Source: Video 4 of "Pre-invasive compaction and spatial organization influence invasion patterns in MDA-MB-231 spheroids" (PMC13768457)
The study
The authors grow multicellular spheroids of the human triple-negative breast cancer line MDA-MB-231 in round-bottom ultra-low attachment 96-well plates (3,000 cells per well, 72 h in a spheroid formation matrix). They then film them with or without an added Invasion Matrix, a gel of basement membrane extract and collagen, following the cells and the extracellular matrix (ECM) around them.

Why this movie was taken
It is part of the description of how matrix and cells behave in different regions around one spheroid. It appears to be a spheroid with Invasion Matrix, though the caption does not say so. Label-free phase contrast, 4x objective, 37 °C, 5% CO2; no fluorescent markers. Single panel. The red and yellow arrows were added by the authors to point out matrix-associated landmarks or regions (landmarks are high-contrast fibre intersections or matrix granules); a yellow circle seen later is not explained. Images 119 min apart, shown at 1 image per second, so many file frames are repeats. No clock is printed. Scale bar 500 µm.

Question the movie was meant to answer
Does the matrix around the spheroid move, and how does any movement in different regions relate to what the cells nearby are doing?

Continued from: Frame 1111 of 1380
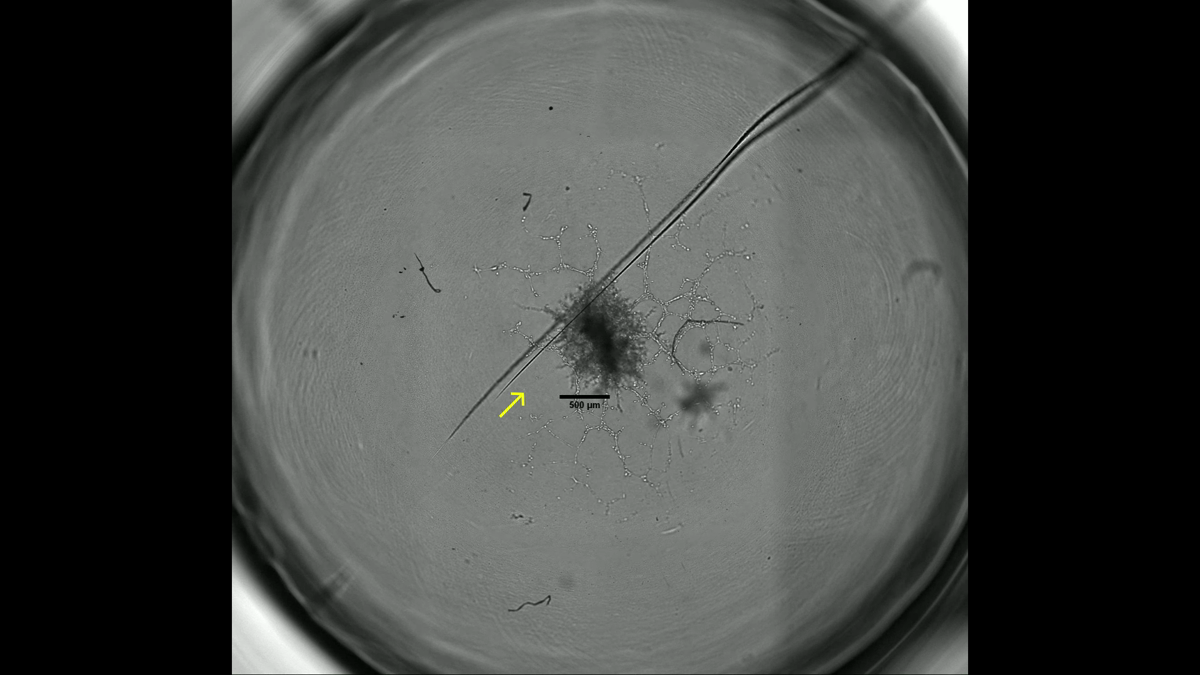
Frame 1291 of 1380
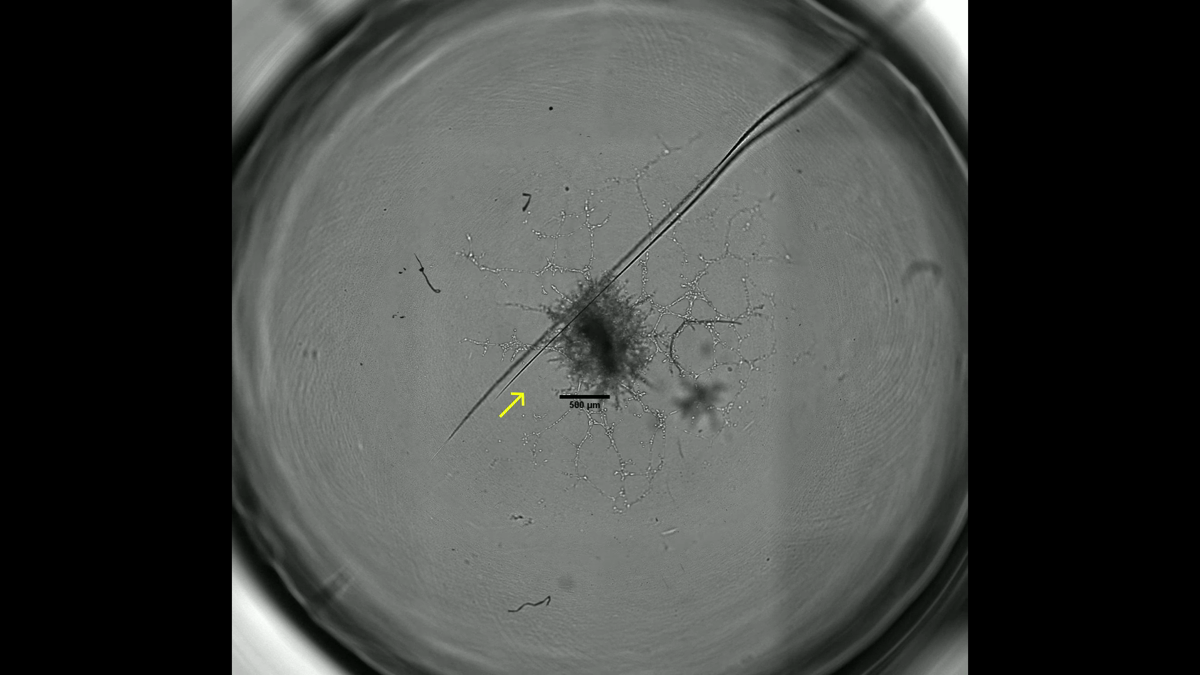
The MDA-MB-231 cells keep invading over about 12 h, but different sectors now behave differently: upper and side fronts advance while the lower network reorganises. The strand running up from the body gains a long, thin branch of several hundred µm, and flank cells beyond the curved fibre reach about 400 µm farther. Below the body, tips barely advance; instead files join into closed loops with cells gathered at junctions, probably because they reuse opened tracks and merge where they meet.

The file crossing the crease near the arrow extends roughly 400 µm. The arrow's granule, drawn in earlier, now creeps only about 20 µm more, while the granule group beyond it, close to which cells are now passing, moves about 40 µm inward. The pull in this sector thus seems to be reaching farther out as cells spread there. Cells near the small hooked fibre shift sideways rather than pass it, and the fibre does not move with them.

The curved fibre shifts about 20–25 µm toward the body, a slow but steady creep that fixed granules nearby do not share. The blurred clump's arms lengthen, strengthening the idea that it is a second invading cell cluster. The main core persists within its spiky halo, so it can still supply cells.

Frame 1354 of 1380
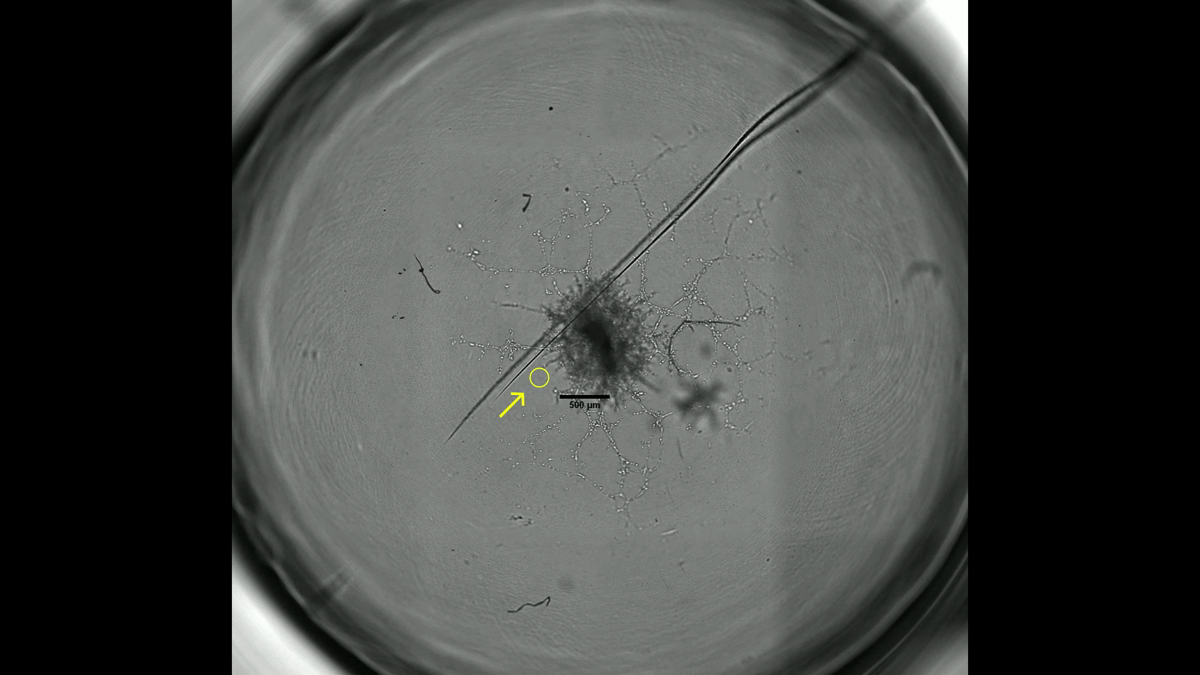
The MDA-MB-231 cells are now mostly remodelling their network while edging outward. Over two imaging steps (about 4 h), the file across the crease near the arrow and the arm above it each gain only about 100 µm. One round cell now sits apart at that arm's tip, as weak cell–cell adhesion would allow. Below the body, cells spread sideways and a beaded link now runs diagonally into the lower loops, probably because scattered cells line up along shared tracks.

Beyond the curved fibre, faint outer cells regroup, first into a small loop and then into a thin file, with little net advance. Part of this could be cells changing depth.

The circle newly drawn between arrow and body surrounds the faint granule that the arrow pointed at in the beginning. It now lies about 180 µm nearer the body, having hardly moved in this interval, so the authors appear to be marking where the matrix has been carried. No strand is resolved inside the circle, and spikes of the halo are still 100–200 µm away: here cells have displaced matrix without visibly occupying it. The curved fibre creeps another 10–15 µm inward, while the hooked fibre and the crease do not move. Invasion is still uneven, and proximity to the core alone does not determine where strands form.

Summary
MDA-MB-231 cells disperse from a dense aggregate into the surrounding gel, moving as loosely joined files and probably combining integrin grip, actomyosin pull and proteolysis, none of which is imaged. Times assume 30 file frames per 119 min image.

Through about 2 h the cells are mostly round. From about 4 h a loose flank patch starts to disperse; by 18 h it sends out branching strands (frame 274), and a faint file leaves the lower end. By 30 h short spikes cover much of the body, the nearby curved fibre has been pulled clearly inward, and the first few cells lie beyond the crease. By 38 h (frame 571) the lower strand branches and a continuous strand crosses the crease; by 50 h invasion is nearly all-round. From 50 to 67 h the matrix at the yellow arrow is drawn in. From 60 to 89 h fronts advance unevenly while files fork, merge into loops and reroute.

By the end the network spans roughly 3.5–4 mm, and a spiky halo surrounds a persistent core.

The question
Largely answered: matrix moves toward the spheroid in every sector where a nearby gel landmark could be followed, at different times. Facing the early flank, the curved fibre shifts inward by roughly 20, 65, 70, 125 and 160 µm in frames 274, 451, 571, 1111 and 1354, fastest at 22–26 h, just after strands touch it. At the red arrow, granules creep inward from the first hours, about 30 µm by 26 h, then slip behind the unmoving crease line. Below the body, granules begin to approach before the strand nears them. At the yellow arrow, the granule creeps only 25 µm in 50 h, then moves 130 µm in about 18 h (7 µm per hour) and slows again. It ends 180 µm inward, at the circle, with no cells resolved there.

So cells go out as matrix comes in, and matrix can move well before cells arrive. Distant specks and the hooked fibres stay fixed, as does one granule only 300 µm beyond the curved fibre; such objects may sit on the plastic, so they are a good drift reference but poor evidence that the far gel is still. A few out-of-focus spots shift outward by up to about 120 µm, which could be optical or a different movement at another depth. Cause is untested, since no force or inhibitor is involved.

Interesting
First, the loosely packed flank invades hours before the dense body. Weak packing may release cells sooner; local gel structure is an alternative. The timing is clear, the cause uncertain. Spheroids compacted to different degrees, in the same gel batch, would test it.

Second, strands become a network of loops, with cells gathered at junctions and routes changing after 60 h. Cells may reuse proteolytic tracks and hold tension between junctions. The network is clear, the mechanism a guess. Collagen reflection imaging with tracked nuclei, laser cuts of links, and MMP or ROCK inhibitors could separate these.

Third, matrix seems to be pulled in two ways: the curved fibre speeds up on contact with cells, while the yellow-arrow granule is drawn from 250 µm or more toward a tuft of cells that never visibly reaches it. In other spheroids, distant collagen can be contracted before any cell leaves, partly through surface tension (glioblastoma, PMC11069407). Here the late, directed pulse fits cell contraction better, but that is a guess. The blurred clump, probably a second invading cluster, could also pull on shared gel. Beads at several depths, z-stacks and a contractility inhibitor added at about 50 h would separate these.

